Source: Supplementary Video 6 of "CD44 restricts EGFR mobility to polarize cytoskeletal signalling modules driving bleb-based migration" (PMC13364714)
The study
The authors squeeze A375M2 human metastatic melanoma cells to a height of 3 µm between non-adhesive (PLL-g-PEG-coated) surfaces. Under these conditions many cells migrate with one long, lasting protrusion called a leader bleb. The authors study how the growth factor receptor EGFR is distributed in the bleb membrane and what controls this.

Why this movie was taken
It is a fluorescence recovery after photobleaching (FRAP) experiment, used to examine how EGFR is supplied to the bleb, including whether vesicle delivery (exocytosis) plays a part. The cell is live, has no drug or knockdown, and expresses EGFR–GFP, which reports where the receptor is. Single confocal panel; intensity is pseudocoloured from dark purple (low) to yellow-white (high), with a colour bar from 5 to 571. The fixed white outline marks the bleached area, drawn around the whole bleb; the cell body is outside it. The printed clock runs from -5 s (before bleaching) to 99 s, with frames about 1 s apart. Scale bar 10 µm.

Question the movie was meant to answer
After the whole bleb is bleached, does EGFR–GFP signal return, how fast, and where in the bleb does it appear?

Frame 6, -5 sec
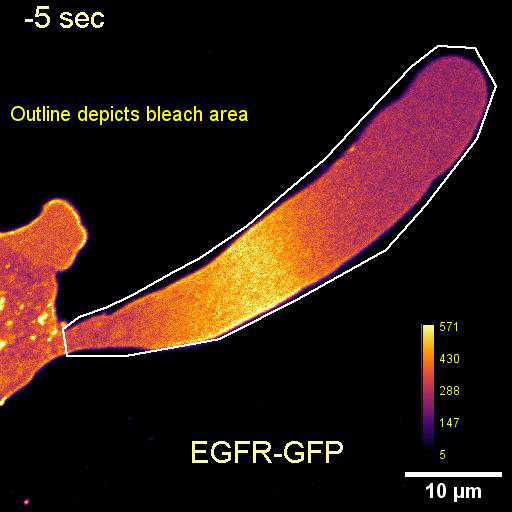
This melanoma cell, squeezed to 3 µm without adhesion, has put out a leader bleb about 50 µm long, joined to the cell body by a narrow neck. In such cells, myosin-driven pressure inflates the bleb, and the actomyosin cortex beneath its membrane flows from tip to neck, helping to drive migration. EGFR is a transmembrane receptor that can diffuse in the plasma membrane and cycle through endosomes.

Before bleaching, EGFR–GFP is unevenly distributed: sparse at the rounded tip, densest in the rear half of the bleb, and lower again toward the neck. The even signal across the bleb is probably the flattened membrane seen face-on. Rearward flow could sweep receptor away from the tip, but newer membrane at the tip or local membrane folding could also contribute; one frame cannot separate these. The cell body holds bright puncta, probably endosomal or secretory vesicles, which are nearly absent from the bleb. A smaller bleb on the body has a receptor-rich rim.

Bleaching the whole bleb removes its own visible pool. Receptor entering along the membrane should return first at the neck, and, at EGFR diffusion rates reported elsewhere, should advance only several micrometres in 99 s. Vesicle delivery within the bleb should instead produce spots or signal far from the neck.

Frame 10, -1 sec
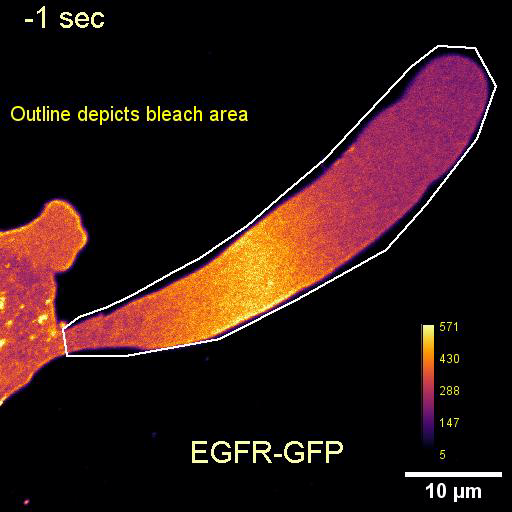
The leader bleb holds its EGFR pattern essentially steady over these 4 seconds: receptor stays sparse at the tip and dense in the rear half, and the bleb neither lengthens nor retracts noticeably. The gradient therefore persists on this timescale, but that does not mean the receptors are still. Diffusion and cortical flow could keep exchanging molecules within a stable profile, and the bleach is needed to expose that exchange. One small EGFR-rich spot on the bleb's edge stays in place, perhaps a membrane fold or a receptor cluster, so it gives no sign of rearward transport over this short time.

Puncta in the cell body shift only slightly, and none is seen entering the bleb. The bleb's signal may be marginally weaker, most simply from imaging-related bleaching rather than receptor loss. This is the baseline against which recovery should be judged.

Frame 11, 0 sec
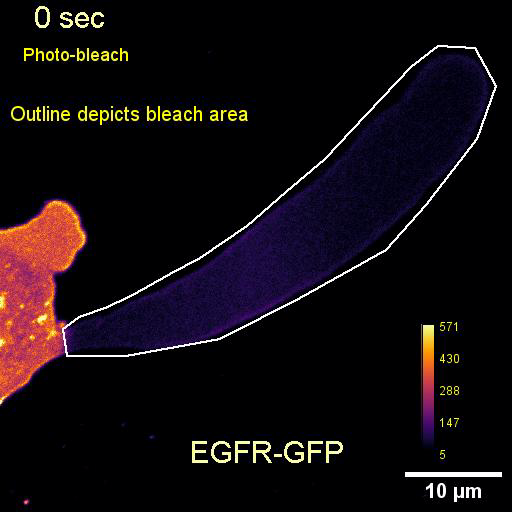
The bleb's EGFR has not left. Its GFP tags have been bleached, so the receptors are still there but now dark. Signal collapses to roughly 10–14% of its former level along the whole bleb while the bleb keeps its shape and length, as expected from bleaching rather than retraction or receptor loss. The faint remainder is still more than twice as strong in the rear half as near the tip, so it is probably unbleached receptor in the old pattern, not new delivery. It is also brighter along the bleb's margins, which were hardly brighter before; the steep side membrane there may have been bleached less completely. The cell body and its smaller bleb keep their EGFR signal and puncta, leaving a fluorescent source beyond the neck. The body looks somewhat dimmer right beside the neck, perhaps from bleach spillover or early exchange with dark receptor.

One earlier expectation needs narrowing: vesicles already in the bleb were bleached too, so their fusion would be largely invisible. Only carriers arriving from the body after the bleach could deliver bright receptor far from the neck.

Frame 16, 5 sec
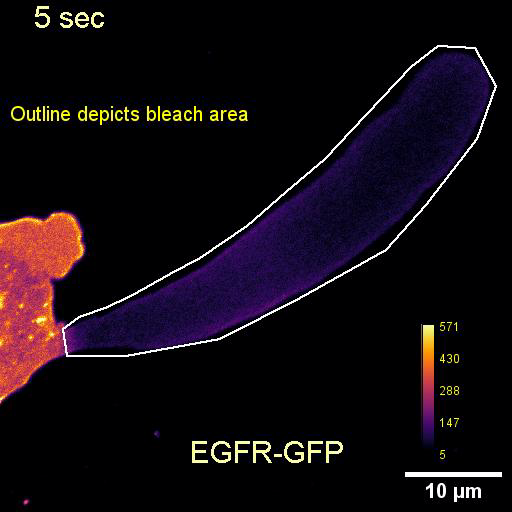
The leader bleb regains a little EGFR–GFP signal within 5 seconds, too far from the neck to be receptor spreading from the body. Signal rises only from about 12% to 13–14% of its pre-bleach level, but it rises near the tip as well as in the rear half, and the bleb's margins gain first while the midline of the shaft hardly changes. Before bleaching, the margins were barely brighter than the middle, so this is not simply the old pattern returning. GFP leaving a reversible dark state, which happens within seconds in other cells (PMC4169462), could contribute but gives no obvious reason for margins to lead. Side membrane that escaped bleaching, or many unresolved vesicles fusing there, are other possibilities; no bright carriers appear in the bleb.

At the neck, EGFR signal now grades into the first micrometre or two of the bleached area, about what lateral diffusion from the body would give this early. Bright puncta stay in the body.

The smaller bleb's top sinks by about a micrometre while the adjoining margin bulges out, so the cortex there is still remodelling after the bleach. The leader bleb holds its shape.

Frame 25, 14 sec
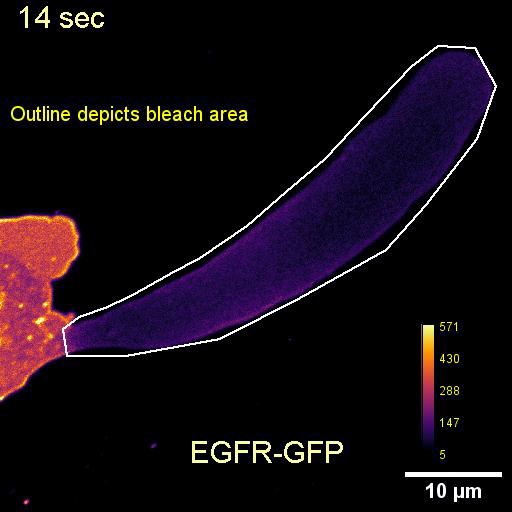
EGFR–GFP keeps returning along the whole bleb rather than advancing as a front from the cell body, and it now returns most near the tip. There it climbs from about 12% to about 20% of its pre-bleach level, against 14% to 16% in the rear half. The rear half stays brightest because it kept the most residual receptor, but the new signal does not copy the old pattern. GFP reviving from a dark state should scale with local receptor, so it does not explain this alone. Diffuse delivery by unresolved vesicles, soluble GFP-bearing fragments, or receptor entering the focal plane from less-bleached side membrane could add to it; the margins still lead. One faint speck inside the bleb lasts only a second or two near 11 seconds, too brief to call a carrier. A dimmer stretch still separates the rear half from the glowing neck, so receptor spreading from the neck cannot account for the rise.

At the neck, the gradient now reaches perhaps 2–3 µm inward, as slow membrane diffusion predicts. The cell body dims slightly, probably mostly from imaging.

The smaller bleb's side margin retracts by about half a micrometre and its rim sharpens, perhaps as membrane folds. Beside the neck, the body pushes out a roughly 1 µm bulge, so local cortical remodelling continues while the leader bleb stays stable.

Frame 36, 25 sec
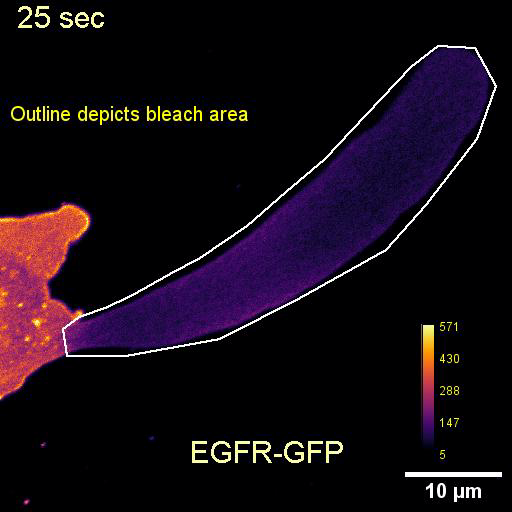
The leader bleb keeps regaining EGFR–GFP at nearly the same slow pace, from about 17% to 20% of its pre-bleach level over these 11 seconds. The gain is roughly even from rear half to tip, so relative to what was there before it is greatest at the tip, whose end is now marginally brighter than the shaft just behind it. The bleb's middle is also filling in toward the brighter margins. A rise this steady and this poorly matched to the old pattern is not what GFP reviving from a dark state would give alone; weak diffuse delivery, soluble GFP-bearing fragments, or receptor spreading inward from less-bleached margins all remain possible. No bright carriers or bursts mark a source. At the neck, the gradient reaches roughly 3 µm inward, so entry along the membrane from the body remains slow and local.

The cell body is much more active. From about 18 seconds, the smaller bleb pushes a rounded, receptor-rimmed bud from its outer corner, growing to 1–2 µm, mostly between 20 and 22 seconds, while its side margin retracts by about a micrometre. Pressure is probably bulging membrane where the cortex is weak, as neighbouring cortex contracts. The margin beside the neck also rounds outward; an EGFR-rich spot there brightens and then fades, more likely a transient membrane fold than cargo entering the bleb.

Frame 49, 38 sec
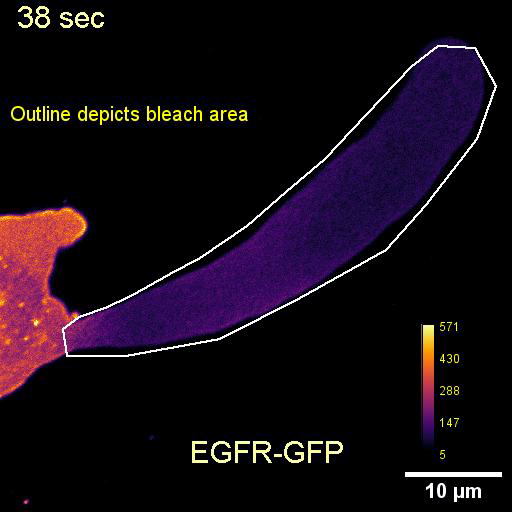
The leader bleb now pushes its tip forward: from roughly 29 seconds the rounded end advances by about a micrometre, past the bleached outline, while its flanks draw in slightly. Continued pressure and cortical contraction probably drive this shape change. The bleb's projected area hardly changes, so the advance needs little or no new membrane; existing membrane and cytoplasm shifting forward would suffice. The advancing end is as dim as the bleb behind it, with no EGFR-rich cap or burst. EGFR-poor or bleached vesicles could still fuse there unseen.

Elsewhere in the bleb, EGFR–GFP still rises, more slowly, from about 20% to 22% of its pre-bleach level, evenly from rear to tip. Margins and middle are now almost equal, and the rear half is only about 1.5 times as bright as the tip, against roughly twice before bleaching. At the neck, the gradient strengthens and reaches perhaps 3–4 µm inward, still consistent with slow lateral entry from the body. Bright puncta remain there.

The smaller bleb's bud stops growing and sinks slightly, but keeps its EGFR-rich rim. The margin beneath it retracts by up to a micrometre, leaving the bud more hooked, probably as the neighbouring cortex contracts.

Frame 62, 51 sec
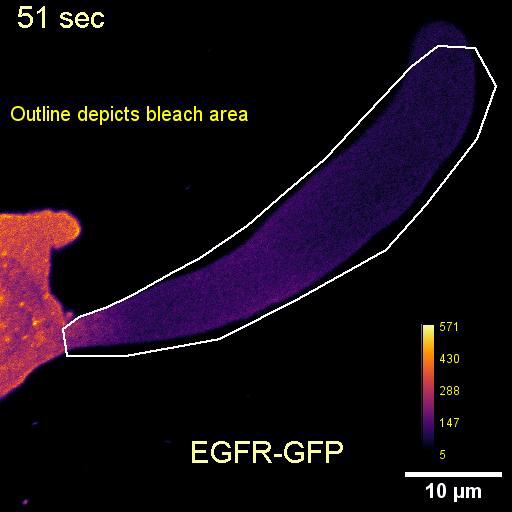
The leader bleb keeps extending without visibly adding fluorescent EGFR at its tip. The end advances nearly 2 µm more, fairly steadily at about 0.13 µm/s, and bulges to one side while the opposite flank draws in by about a micrometre. Uneven cortical contraction probably pushes cytoplasm into a more yielding part of the tip. This new cap lies outside the bleached outline but is as dim as the bleb behind it, and the bleb's projected area stays within a few percent, so it was probably built largely from membrane already in the bleb. EGFR-poor vesicles could still contribute unseen.

At the neck, bright receptor now grades roughly 4–5 µm inward, with a dimmer stretch beyond it. This slow spread fits lateral diffusion, and forward membrane flow could help it: in the study's companion movie of a band bleached across the bleb, the dark band drifts slowly toward the tip as it fills. The diffuse rise in the rest of the bleb has stopped, holding near 22% of the pre-bleach level, and no bright puncta enter it.

The smaller bleb's bud sinks by about half a micrometre, and its bright rim weakens. A small EGFR-containing knob persists beside the neck, probably a membrane fold or microbleb.

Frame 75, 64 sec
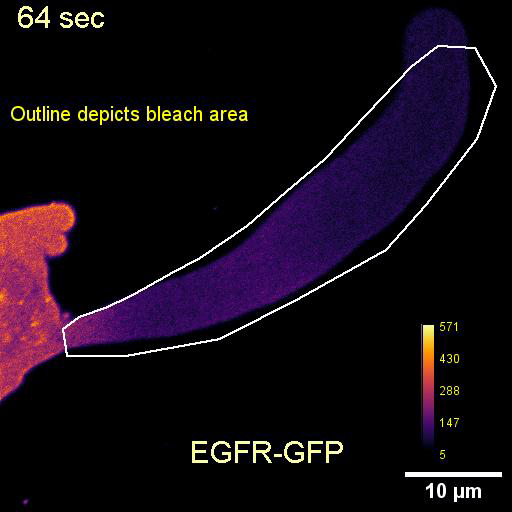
The cell body breaks out a fresh bleb beside its old bud in the last 4 seconds or so. A shoulder rises on the smaller bleb's margin, then swells mostly within about 2 seconds into a rounded lobe roughly 2 µm across, displacing the older bud by about a micrometre. Such speed suits pressure driving membrane off a locally weak cortex. The new lobe is as EGFR-rich as its surroundings, so receptor probably flows in with existing membrane.

The leader bleb's tip advances another 1.4 µm, fairly steadily at about 0.1 µm/s and a little slower than before, while its outer flank draws in by about half a micrometre. The border between the residual EGFR-rich rear zone and the sparser front also begins to creep tipward, by somewhat under a micrometre. Receptor-bearing membrane in the shaft therefore seems to move forward with the growing tip, not rearward. The cap stays dim, so growth still does not visibly bring in fluorescent EGFR.

The neck gradient still spans roughly 5 µm, without a clear advance, though compression blurs its edge and makes the earlier distances approximate. Further along, EGFR–GFP stays near 22% of its pre-bleach level, and no puncta enter. This argues against rapid resupply of fluorescent receptor, but not against slow delivery.

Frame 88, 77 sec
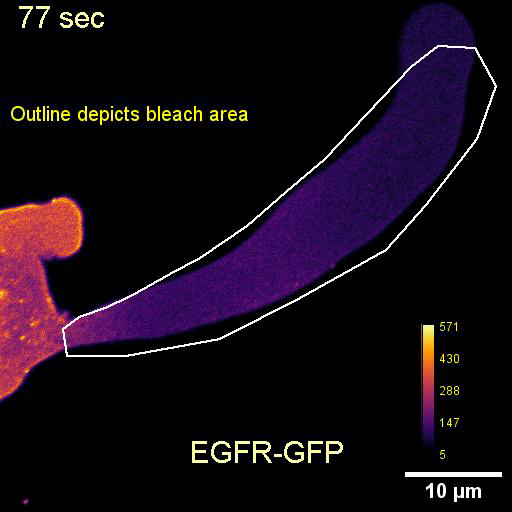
The smaller bleb finishes a rapid expansion and then steadies. Within about 2 seconds its fresh lobe spreads outward and over the older bud, which shrinks to a nub by 68 seconds and is absorbed into one blunt lobe soon after. The lobe keeps its receptor density as it grows, again suggesting existing membrane flowing in. Its rim then sharpens, probably because reforming cortex gathers slack membrane, though cortex is not labelled.

The leader bleb's tip now widens more than it lengthens: it advances only about 0.5 µm, while the cap broadens by roughly 1 µm and the flank behind draws in. Contraction there probably squeezes cytoplasm into the more yielding cap, which remains dim. The border of the EGFR-rich rear zone keeps creeping toward the tip, so resident receptor is still being carried forward.

At the neck, EGFR–GFP still grades about 5–6 µm inward, little changed, as expected when diffusion slows with distance. The rest of the bleb brightens slightly, from about 22% to 25% of its pre-bleach level, but the body sharpens and brightens a little too, so part of this is probably focus. A faint spot on the outer flank is seen only at the very end and has no visible path from the body. Any delivery of fluorescent receptor remains weak on this timescale.

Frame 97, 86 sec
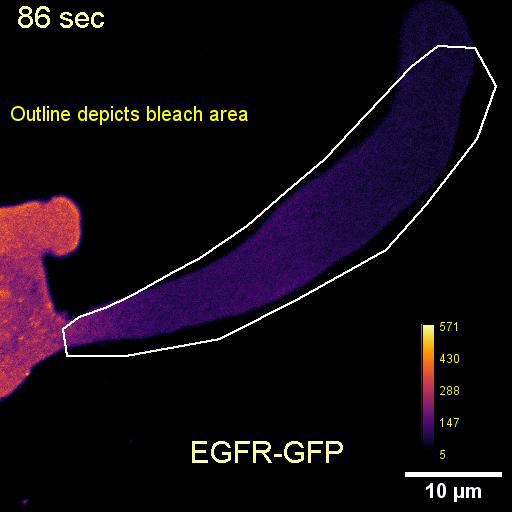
The leader bleb still gets no visible boost of fluorescent receptor, while its front keeps reshaping. The tip creeps forward by about 0.3 µm, reaching the edge of the view, and the outer flank behind it draws in by roughly 0.5 µm. Contraction there is probably still pushing cytoplasm forward, and the cap remains dim. The border of the residual EGFR-rich zone sits further tipward again, in keeping with membrane moving forward along the shaft. The faint spot on the outer flank is gone by 79 seconds, after 2 seconds at most, too brief to tell a fold from a vesicle.

The cell body dims over this interval. Its puncta fade together from about 80 seconds and the smaller bleb's rim loses its sharpness, while the leader bleb also dims along its length. Loss in so many places at once suggests a slight focus shift plus imaging-related bleaching rather than a wave of vesicle fusion, particularly as no diffuse signal rises in exchange. Small intensity changes are now less reliable.

At the neck, EGFR–GFP still grades about 6 µm inward, compatible with slow lateral entry. The smaller bleb's blunt lobe rounds up and retracts by about 0.2 µm, so its expansion has ended.

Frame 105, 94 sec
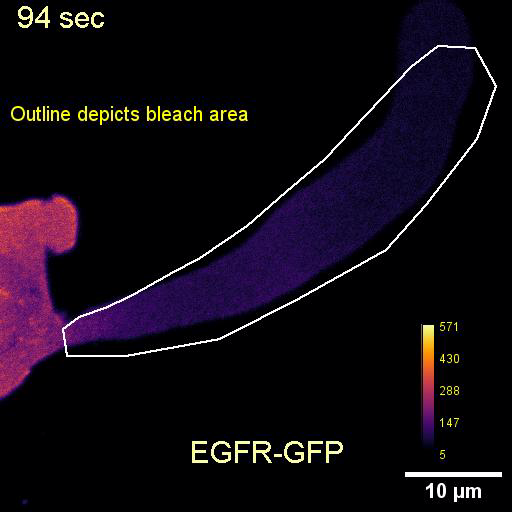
The leader bleb is still not refilled with EGFR after more than 90 seconds; the clearest local gain in fluorescent receptor remains at the neck. It grades roughly 6 µm into the bleached region, with no clear advance in these 8 seconds. Spreading that far in this time implies an effective diffusion coefficient of roughly 0.1–0.2 µm²/s, close to the 0.11 µm²/s measured for EGFR–eGFP in another cell type (PMC6650801), so lateral entry could supply it, with or without help from forward membrane flow. Farther out, signal falls by about a fifth rather than rising, and no carriers enter. The cell body and its puncta fade too, so imaging losses or focus drift explain most of the fall and could hide weak delivery.

The leader bleb keeps reshaping while dim: its outer flank draws in by about 0.5 µm and the cap shifts slightly toward the opposite side, its end now cut off by the view. The smaller bleb's lobe retracts gradually by another 0.3–0.4 µm, probably as cortex rebuilt beneath its membrane contracts.

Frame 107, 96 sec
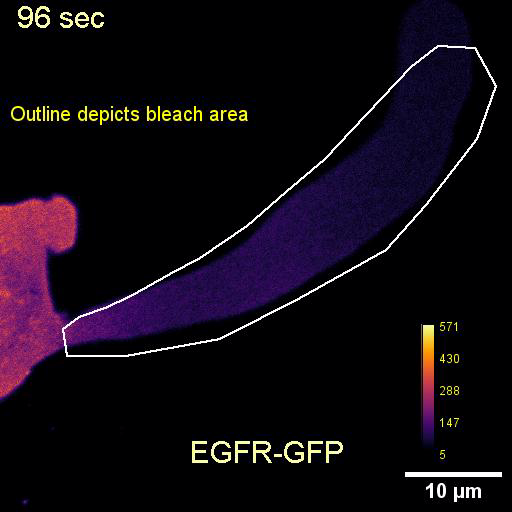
The cell shows no clear change in EGFR supply over these 2 seconds: fluorescent receptor still grades about 6 µm in from the neck, the rest of the leader bleb stays dim, and no bright carriers enter. If lateral diffusion has set that distance so far, the gradient should advance by less than 0.1 µm in this interval, so its apparent standstill is expected.

At the same effective rate, receptor would need more than an hour to diffuse the bleb's roughly 50 µm length. The bleb therefore probably works mostly with the EGFR it already holds on the minute scale. The weak recovery does not show that EGFR is immobile, because bleached receptors could be moving freely within the bleb unseen. In the study's companion movie, in another cell, small bleached spots refill from their surroundings, half-way in about 3 seconds near the tip but about 12 seconds near the base. Receptor there is mobile but slower where it is dense, which could help hold a rear-weighted pattern.

The leader bleb and the smaller bleb's lobe essentially hold their shapes.

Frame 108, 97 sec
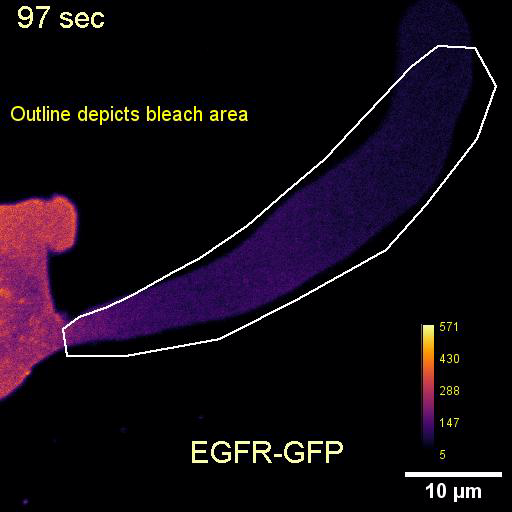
The cell makes no clear change in how it supplies EGFR to the leader bleb over this second. The body's puncta, the smaller bleb's rim and a small receptor-rich spot on the body's lower margin all look slightly brighter or sharper together, and the leader bleb lifts faintly along its length too. Simultaneous change in such separate places most simply reflects a small focus shift, not exocytosis. It supports the earlier suspicion that part of the dimming after 82 seconds was focus-related, since bleached GFP would not brighten again this way.

The bleb's faint rise should therefore not be counted as recovery: it has no local source, and no bright carriers enter. Receptor still grades about 6 µm inward from the neck, as slow lateral entry predicts. Both blebs keep their outlines, so neither cortical contraction nor pressure produces a visible shape change in this second.

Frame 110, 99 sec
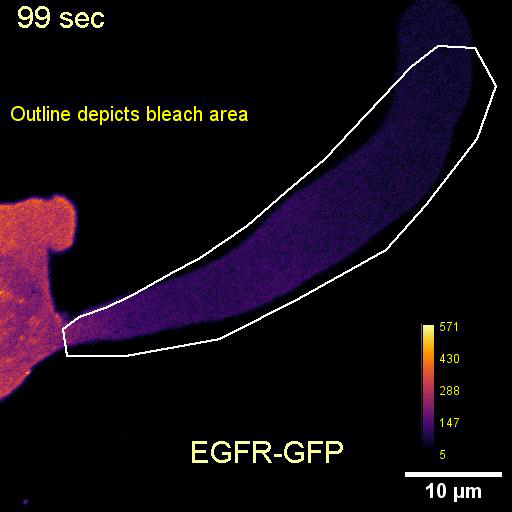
The cell ends the recording with its leader bleb still largely unreplenished by fluorescent EGFR. Over these 2 seconds both blebs hold their shapes, the receptor gradient still reaches about 6 µm in from the neck, and no bright carriers enter. Slight brightening of the smaller bleb is no larger than the flicker between frames.

Across the 99 seconds, the bleb regained a faint, diffuse signal, from about 12% to 22–25% of its former level, mostly within the first 40 seconds, plus a local gradient at the neck. Slow lateral entry could account for the neck. The diffuse part led at the margins and was relatively greatest near the tip, so dark-state GFP recovery may contribute but probably does not explain it alone; weak vesicle delivery, soluble fragments or less-bleached side membrane could add to it. The advancing tip never gained an EGFR-rich cap and no bursts appeared, so this cell shows no sign of rapid exocytic supply there. Fusion of vesicles bleached inside the bleb would remain hidden.

Bleaching the whole bleb dims most internal movement and cannot show how the gradient formed. The residual pattern did creep tipward as the tip grew, which does not suit receptor being swept rearward.

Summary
This confined melanoma cell keeps a long leader bleb whose EGFR is sparse at the tip and densest in the rear half. Receptor-bearing puncta stay in the cell body. Bleaching at 0 s cut the bleb's signal to about 12% without retracting the bleb. A faint, diffuse signal then rose steadily to about 20% by 25 s and 22% by 38 s and stayed near there, touching 25% at 77 s in sharper focus. It led at the bleb's margins and was relatively greatest near the tip, so the rear-to-tip contrast fell. Receptor also graded in from the neck, reaching about 2–3 µm by 14 s, 4–5 µm by 51 s and roughly 6 µm by 86–99 s, as slow membrane diffusion could produce.

From about 29 s the tip advanced, by 5 µm or so in all, while the flanks drew in and the projected area hardly changed. Pressure and cortical contraction probably pushed existing contents and membrane forward; the border of the EGFR-rich zone crept 2–3 µm tipward. The new cap stayed dim. The smaller bleb on the body remodelled repeatedly, budding from 18 s, expanding quickly around 62–68 s, then rounding and slowly retracting. After about 80 s, probable focus drift and imaging losses limit what weak signals can show.

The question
EGFR–GFP returns only partly within 99 s. A diffuse signal rises along the whole bleb, mostly in the first 40 s, from about 10% to 26% of the pre-bleach level near the tip and from 13% to 20% in the rear half; a slower, local return begins at the neck. There are no clear carriers or bursts, only two faint specks lasting a second or two. Comparing -5, 0, 14, 38, 77 and 99 s shows this.

The movie answers clearly how much signal returns and where, but only partly how. Lateral entry explains the neck but cannot reach the tip in time. GFP leaving a dark state may contribute to the diffuse part but should follow the old pattern, which the gain does not. The movie argues against rapid delivery of bright receptor, including by exocytosis at the tip. It cannot exclude weak diffuse delivery, soluble fragments, spread from less-bleached side membrane, or fusion of vesicles bleached inside the bleb. This is one cell without a drug control.

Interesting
Before bleaching, EGFR peaks in the rear half and falls again toward the neck. Rearward actin flow is an unlikely cause: the residual pattern creeps tipward here, and in a companion movie a jasplakinolide-treated cell still has more EGFR toward the base. Slower receptor mobility at the base, seen in another companion movie, is more plausible; the authors link it there to CD44. The pattern is clear, its cause not shown here. Spot bleaching at several positions with and without CD44 would test it.

The tip grows while the bleb behind narrows, without gaining bright receptor. Since projected area barely changes, existing membrane probably moves forward, though EGFR-poor vesicles could contribute. The shape change and tipward creep are clear, the membrane source only plausible. Tracking photoconverted membrane protein, alongside exocytosis inhibition, would test this.

The diffuse recovery starts at the margins and is relatively greatest near the tip. Side membrane spared by the bleach, weak fusion at the margins, or soluble GFP could each contribute. The pattern is measurable, its cause a guess. Bleaching through the full height, a fixed-cell control for dark-state recovery, and blocking exocytosis would separate these.

